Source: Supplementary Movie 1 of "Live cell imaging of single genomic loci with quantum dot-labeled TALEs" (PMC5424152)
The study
The authors develop a way to look for single gene loci in living human cells. Two TALEs (designed DNA-binding proteins carrying a nuclear localization sequence) are made against adjacent sequences of integrated HIV-1 proviral DNA, and each is labelled inside the cell with a quantum dot of a different colour.

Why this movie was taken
It is the time-lapse of living cells given both probes. The cells are most likely U1, a human monocytic line carrying integrated HIV-1 provirus; the caption says only "living cells". Red is QD625, meant for TALE N2-L; green is QD525, meant for TALE N2-R; blue is the DNA dye Hoechst 33342, marking the nucleus. Quantum dots not attached to a TALE can also give red or green signal. It is a single merged-colour confocal view, with a white arrow drawn on the frames. There are 17 frames; the frame interval, scale and whether each frame is one plane or a projection are not given.

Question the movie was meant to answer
Where are the red and green signals relative to each other and to the nucleus, and how do their positions and appearance behave over time?

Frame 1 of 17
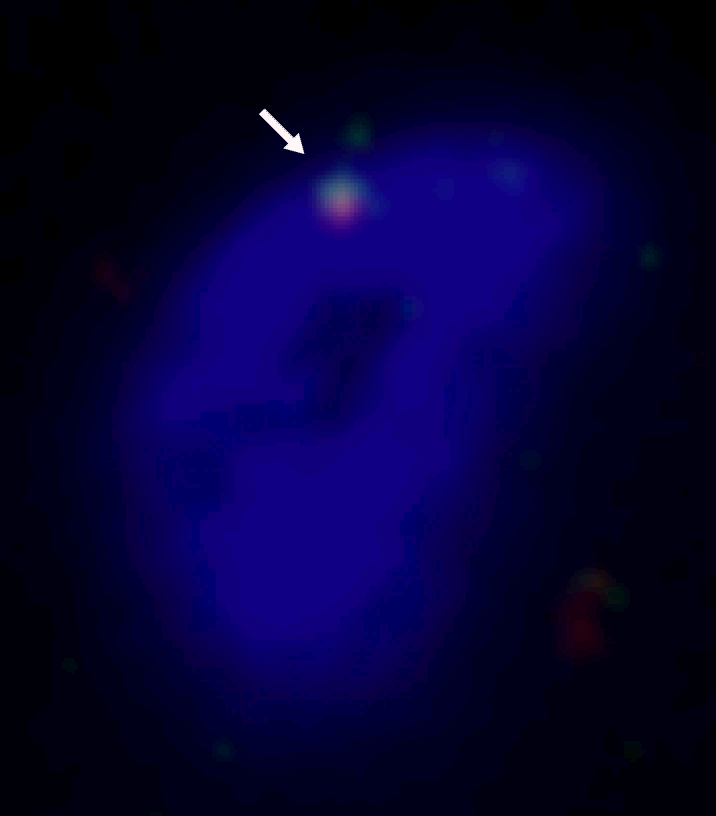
The system is one living cell, probably a U1 monocyte, whose chromosomes carry HIV-1 DNA copied in by the viral integrase and inherited like a host gene. Each TALE reads DNA through a row of repeats, roughly one base per repeat, and its localization sequence lets importins carry it through nuclear pores. Because N2-L and N2-R recognise adjacent sequences, a provirus holding both should bring QD625 and QD525 together within one diffraction-limited spot, whereas unbound or unattached dots should wander separately. The experiment asks whether such a pair stays together and moves like chromatin.

The nucleus looks intact and in interphase: Hoechst fills a broad, elongated body with no condensed chromosomes, and the dim patches inside are probably nucleoli or a fold of the envelope. At the arrow, just inside the nuclear rim, QD625 and QD525 overlap, but QD525 is centred nearer the rim by about a third of the spot's width. Adjacent sites lie only nanometres apart, so their spacing cannot produce this offset; motion between colour exposures, colour misalignment or a second, independent dot may. HIV-1 proviruses favour the nuclear periphery in other cells (PMC3847807), but one frame cannot exclude chance overlap, dots at another depth or an aggregate. Fainter QD525 spots lie over and outside the nucleus, and a mixed cluster sits beyond its edge, presumably in cytoplasm, so meeting of the two signals alone does not prove binding.

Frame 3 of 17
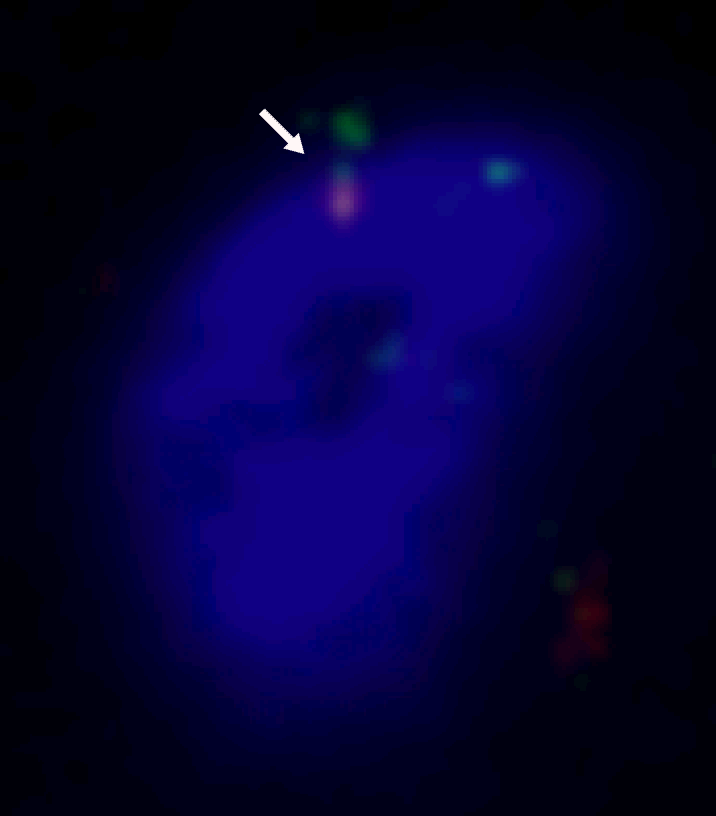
The paired signal at the arrow stays put while QD525 changes form around QD625. QD625 remains just inside the nuclear rim in all three frames, as expected of a TALE held on chromatin, which in other cells jiggles within a small territory, though a trapped aggregate would also stay. QD525 first lies toward the rim, then overlaps QD625 almost fully, and finally weakens into two foci, one still on QD625 and one reaching toward the rim. It loses about two-thirds of its brightness while QD625 loses only about a quarter, so a focal shift alone is unlikely. Blinking, or some of several QD525 dots going dark, explains it without N2-R unbinding; two foci hint at more than one dot, or at one dot flickering during the scan.

Elsewhere, QD525 brightens just outside the rim and near the nucleus's far shoulder, and patches come and go by the central dim region. In the presumed cytoplasmic cluster, QD525 overlaps QD625 and then lies mostly apart, suggesting brief, non-specific encounters.

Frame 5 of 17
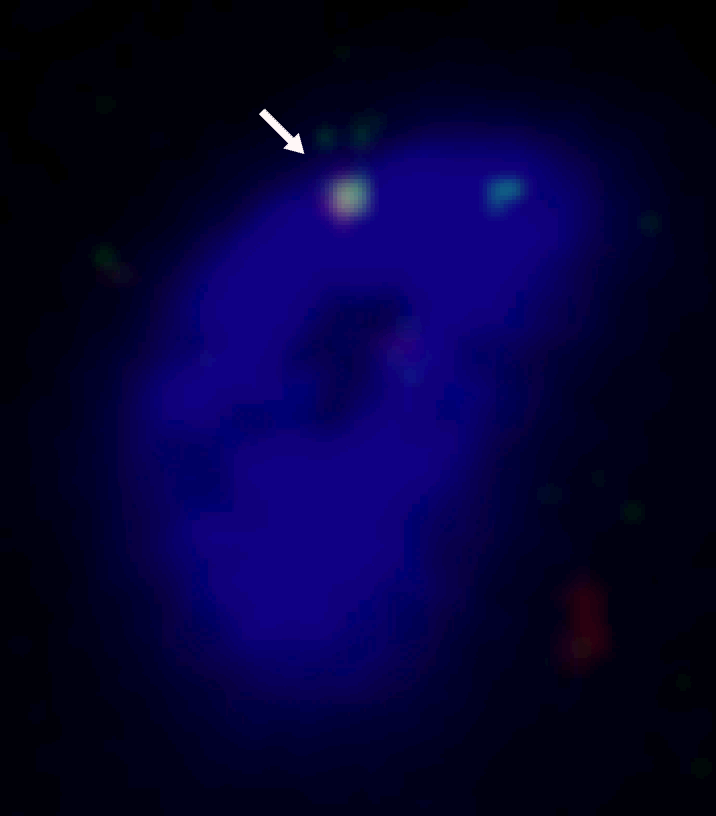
The paired signal behaves more like two probes held at one place than like a chance crossing. QD525 overlaps QD625 in both new frames and regains full strength, while QD625 barely moves against a nearly still nucleus. Blinking fits this recovery, because a quantum dot can go dark while its TALE stays on the DNA. QD525 never vanished here, however, so several dots, or switching faster than one exposure, fit better than a single dot that went fully dark. Arrival of another N2-R and a trapped aggregate remain possible. The small offset changes direction because QD525 shifts and QD625 does not; chromatin carrying both probes should shift both.

At the nucleus's far shoulder, QD525 also stays within a small area, but without QD625. U1 cells are reported to carry two proviruses (PMC5237276), so this could be one with only N2-R visible, though non-specific sticking explains it equally well. Beside the central dim region, faint QD625 now appears next to weak QD525, so both probes can also meet, or stick, elsewhere in the nucleus. QD525 just outside the rim spreads and then splits into faint spots, as expected of mobile dots. The presumed cytoplasmic cluster keeps QD625 but little QD525.

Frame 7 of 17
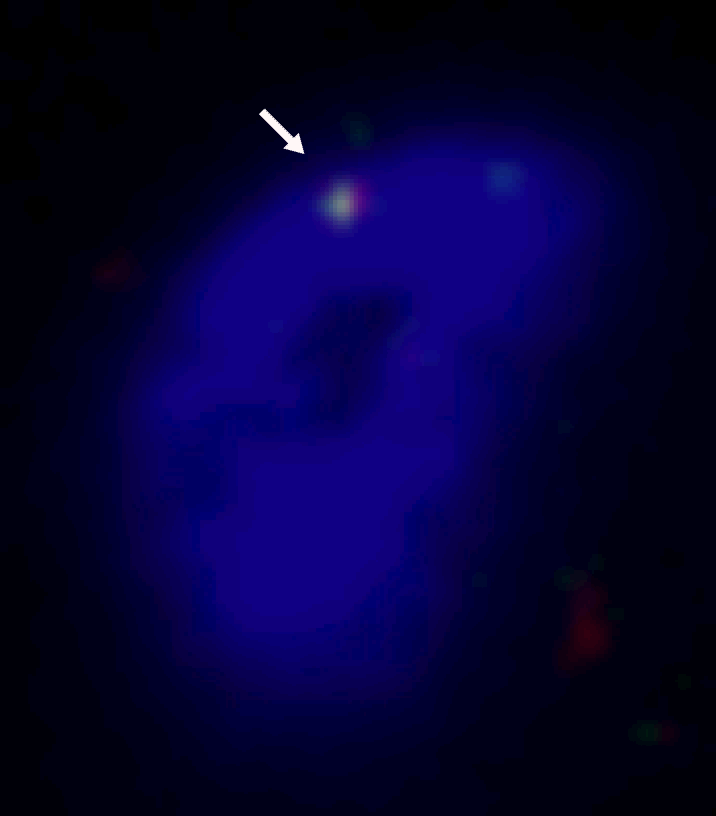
The two probes stay together at the arrow through both new frames, which strengthens the case for a shared anchor just inside the nuclear rim, probably chromatin. QD525, which lay on the far-shoulder side of QD625, now lies on the opposite side along the rim and stays there in both frames. A constant colour misalignment or rigid spacing would not reverse like this. Chromatin jiggle should carry both probes, yet QD625 hardly moves, so dots blinking unequally within one trap, or noise in spots only a few image points wide, explain it better.

At the far shoulder, QD525 nearly vanishes, then returns faintly at almost the same place. In the same frame both arrowed probes dim by about a third and the QD625 cluster outside the nucleus dims more, so a brief loss of focus may explain this as well as blinking. There is still no QD625 at the shoulder to support a second provirus. Beside the central dim region, QD525 brightens for one frame with a trace of QD625 next to it, and then QD625 outlasts it as the clearer spot: a brief meeting of both probes, probably weak retention.

Outside the nucleus, QD625 persists in the presumed cytoplasmic cluster while QD525 spots change around it, so retention alone does not require viral DNA.

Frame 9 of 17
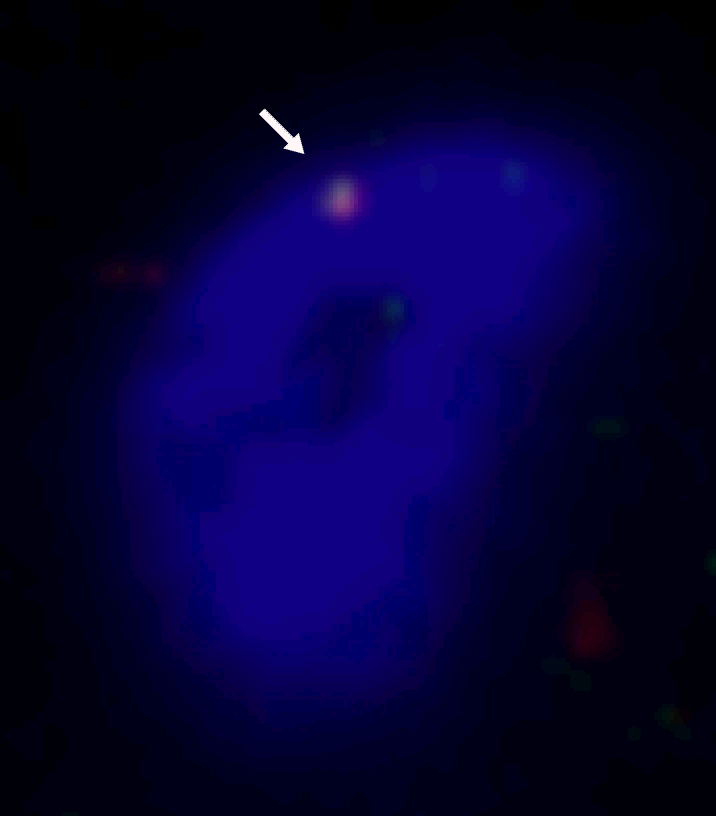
The arrowed pair still behaves as two probes sharing one anchor: QD625 and QD525 stay in contact just inside the nuclear rim for both new frames, even as their arrangement changes. QD525 first lies on the rimward side, extending partly around QD625, then overlaps it almost fully. QD625 moves far less meanwhile, so a chromatin territory jiggling between colour exposures, which should displace both probes, explains little of this. The non-round shape in one frame suggests an extra QD525 dot, as in a small aggregate, or blinking during the scan. Aggregation is a real concern, since conventional TALEs often clump in human cells (PMC5385610).

QD525 beside the central dim region offers a useful contrast. It brightens at that region's edge, then appears nearer the rim, a larger jump than the pair makes. One dot may be diffusing or briefly sticking there, or one may have gone dark as another lit up; QD625 leaves at most a trace beside it. The far-shoulder QD525 stays faint but nearly fixed, again without its partner.

Outside the nucleus, the QD625 cluster persists, while a separate QD625 patch on the opposite side resolves into two spots, probably mobile or blinking dots. Nothing shows either entering the nucleus.

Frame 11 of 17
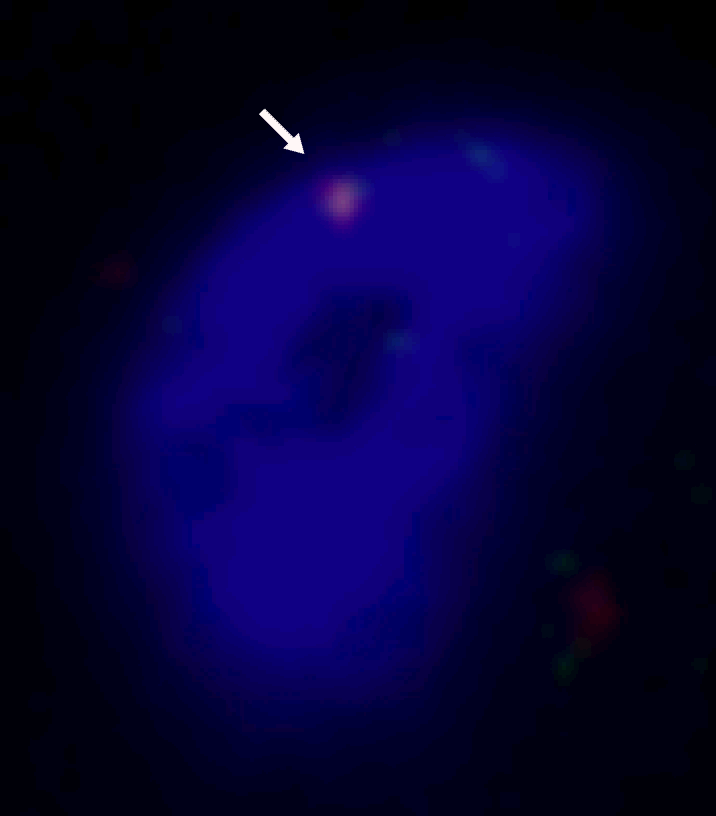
The arrowed pair keeps acting as two probes on one anchor, while encounters elsewhere are brief. QD625 and QD525 remain joined just inside the nuclear rim. They overlap almost fully, then QD525 loses about 40% of its brightness and stretches toward the far-shoulder side, while QD625 keeps its place and nearly all its brightness. This fits dots blinking at one anchor better than separation or a change of focus. In the presumed cytoplasmic cluster, by contrast, QD525 meets QD625 for one frame and then lies mostly apart. A similar one-frame overlap occurs in the QD625 patch on the opposite side of the nucleus. Persistence thus sets the arrowed pair apart more than overlap does, though it cannot exclude an aggregate.

The far-shoulder QD525 disappears, then an elongated signal appears nearer the arrowed pair along the rim. This weakens my earlier reading of a nearly fixed dot, and of a second provirus: it may have moved during exposure, or other dots may have lit up.

Beside the central dim region, QD525 shifts deeper and then holds its place for two frames without QD625, probably transient, non-specific retention.

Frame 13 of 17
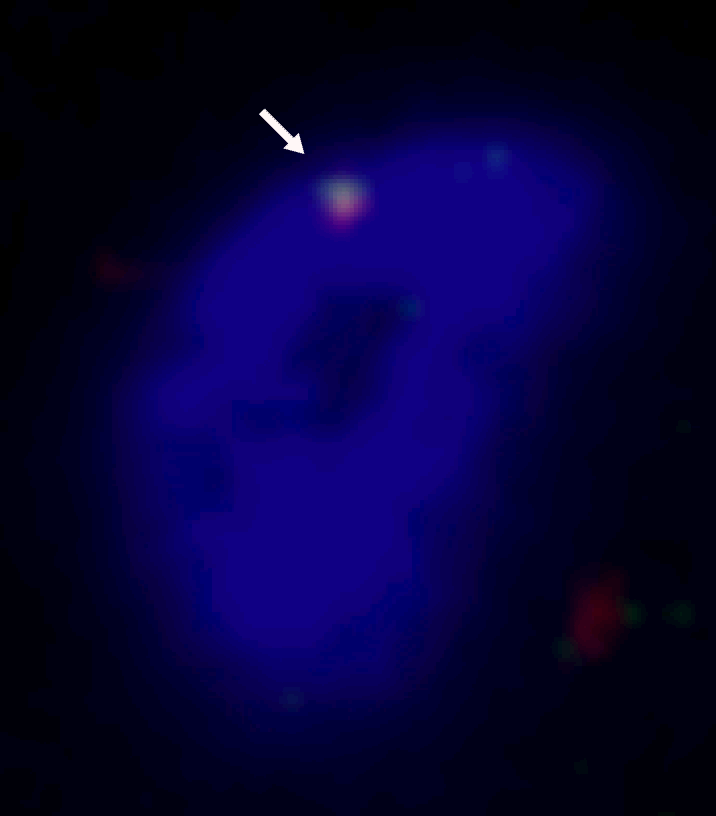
The two probes at the arrow keep their shared anchor while N2-R's signal fluctuates. QD525 falls to its faintest so far, less than a third of its peak, and lies mainly on one side of QD625 with a weaker part still over it. It then returns broad and bright, overlapping QD625 and extending toward the nuclear rim. QD625 hardly moves and is near its own brightest as QD525 fades, so neither a focal shift nor movement of the site explains the loss. Since QD525 never disappears, a single dot entering a dark phase fits less well than one of several dots going dark, or a dot flickering within each exposure. A second QD525 dot may also have joined, so an aggregate remains possible.

Beside the central dim region, QD525 appears as two spots, then one nearer the rim. This suggests several unpaired dots, or one moving during the scan, and supports brief, non-specific retention. QD525 at the far shoulder fades and recovers within a small area, still without QD625, so it is held loosely at most.

The presumed cytoplasmic QD625 cluster persists but changes outline, perhaps as a loose group of dots or a vesicle's contents. QD525 spots touch its edges at different places in successive frames, unlike the sustained pairing at the arrow.

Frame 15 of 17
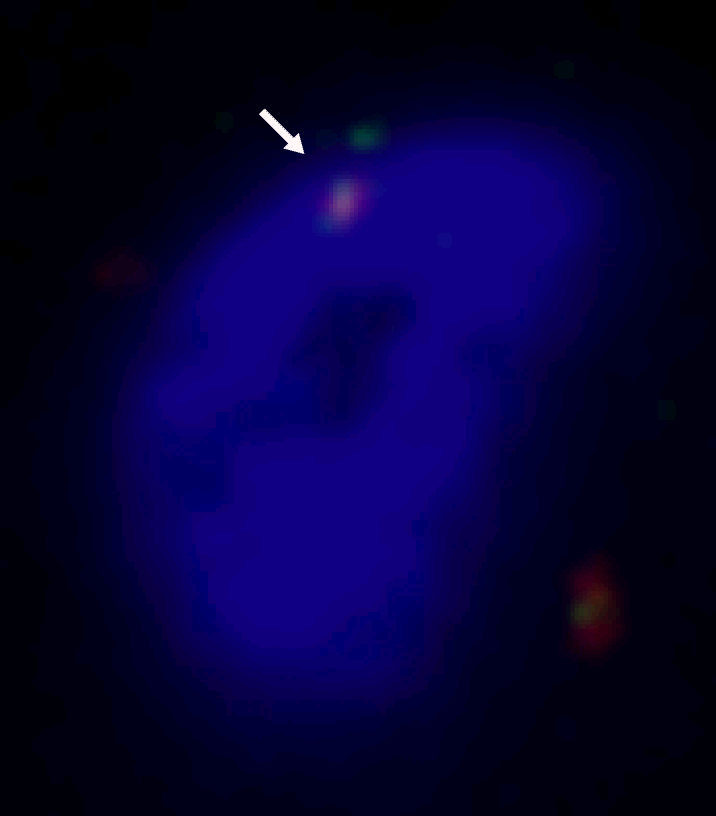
The arrowed pair keeps its anchor while its probes rearrange again. QD525 stays broad on the rimward side of QD625 for one more frame, then loses about a third of its brightness and narrows into a streak across QD625 that reaches inward. QD625 hardly moves, so chromatin jiggle explains this less well than one of several QD525 dots going dark, or blinking during the scan.

As the pair narrows, a QD525 spot brightens just outside the rim. It probably did not come from the pair, because a trace was already there one frame earlier, while the pair was still broad. A nearby dot coming out of a dark phase or into focus is likelier than escape through the envelope.

In the presumed cytoplasmic cluster, QD525 overlaps QD625 in both new frames, at shifting positions, and both probes brighten there in the second. That softens my earlier contrast with one-frame encounters: loose trapping can hold both colours together briefly without viral DNA. Inside the nucleus, unpaired QD525 leaves the central dim region's edge. The far-shoulder signal spreads while a separate QD525 spot appears between it and the pair for one frame; then both disappear, supporting weak, non-specific retention.

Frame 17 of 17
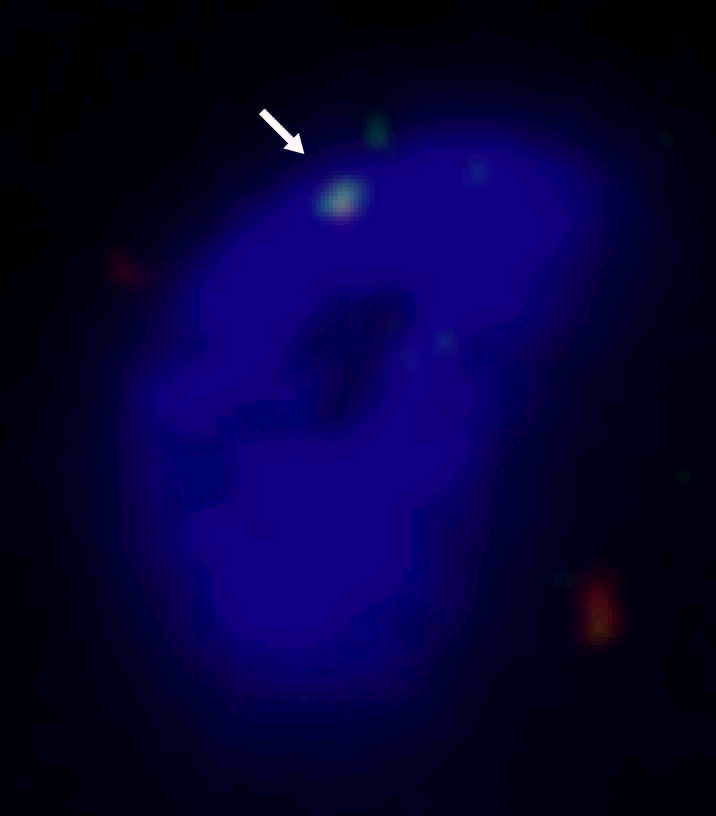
The arrowed pair ends the movie still sharing one anchor just inside the nuclear rim, but its two probes change in opposite directions. QD525 first overlaps QD625 compactly, then broadens and more than doubles in brightness until it covers most of it, while QD625 fades to its lowest level, about 40% of its peak. The site scarcely moves. Opposite changes cannot be a shared loss of focus; independent blinking or a changing number of dots at one anchor fits. The QD625 cluster outside the nucleus brightens meanwhile, so general bleaching is unlikely. The spot outside the rim fades and returns near the same place independently of the pair, which further weakens the idea of escape.

Unpaired QD525 reappears at the far shoulder, then weakens and shifts, and small spots return near the central dim region. Repeated reappearance fits blinking or weak retention, still without QD625. In the presumed cytoplasmic cluster, QD525 lies mainly at the edge and then overlaps the brightened QD625 again.

Over the movie, this is the only long-lasting intranuclear pair, as expected of TALEs on one provirus. Without a provirus-free control or a frame interval, these frames cannot prove binding or give its lifetime.

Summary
TALEs read DNA through their repeats and enter nuclei using a localization sequence. N2-L and N2-R recognise adjacent proviral sequences, so binding both should hold QD625 and QD525 together on chromatin. In this interphase nucleus, one pair stays just inside the rim from frame 1 to 17 (real time unknown). QD625 hardly moves, while QD525 shifts sides and fluctuates: weak around frame 3, strong by frame 5, faintest then broad across frames 12–13, and bright again at 17 as QD625 falls to about 40% of its peak. Neither probe ever goes dark. Chromatin jiggle should move both probes alike, so it explains little of QD525's shifting; several blinking dots, flicker within an exposure, or noise in spots only a few image points wide fit better. An aggregate would behave the same way, and conventional TALEs often aggregate in human cells (PMC5385610).

Elsewhere in the nucleus, QD525 recurs without a lasting partner at the far shoulder (bright in frame 5, faint in 9, absent in 10 and 15) and beside the central dim region, where QD625 joins it faintly around frames 5–7. Outside, presumably in cytoplasm, a QD625 cluster persists and repeatedly meets QD525, including in frame 17.

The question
Partly answered. QD625 and QD525 touch or overlap at one site within the Hoechst-stained nucleus, near its edge, in frames 1–17; frames 1, 5, 9, 13 and 17 show the site holding while its arrangement and brightness change. Other nuclear QD525 is mostly unpaired and intermittent. Both probes also occur outside, where overlap is looser and changing (frames 2, 10, 15, 17). This supports a shared, confined anchor, as expected of one provirus. It does not prove sequence-specific binding: aggregation, sticking and overlap in depth remain possible, and the broad Hoechst edge does not mark the envelope sharply. Without scale or frame interval, neither motion in real units nor binding lifetime can be measured.

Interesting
1. QD525 appears beside the central dim region in nearly every frame (clear in 2, 8, 10 and 12) but rarely elsewhere in the nucleus apart from the shoulder and the pair. If that region is a nucleolus, its bordering chromatin may retain probes weakly. HIV-1 DNA gathers around nucleoli in quiescent T cells (PMC11067448), so proviral binding there is also conceivable. Recurrence is clear; the cause is uncertain. A nucleolar marker, provirus-free cells and dots without TALEs would test this.

2. The extranuclear QD625 cluster persists but changes shape. It could be dots trapped in endosomes or aggregated before import. I am confident it persists, but not what holds it. Endosome or lysosome markers and swapping the dot colours between TALEs would separate compartment from probe effects.

3. Only one lasting pair is visible, although U1 cells are reported to carry two proviruses (PMC5237276). If these are U1 cells, the other may be out of focus, incompletely labelled or inaccessible in compact chromatin. Confidence is low. Full-depth imaging followed by DNA FISH on the same cell would locate both and test whether the arrowed pair marks one.

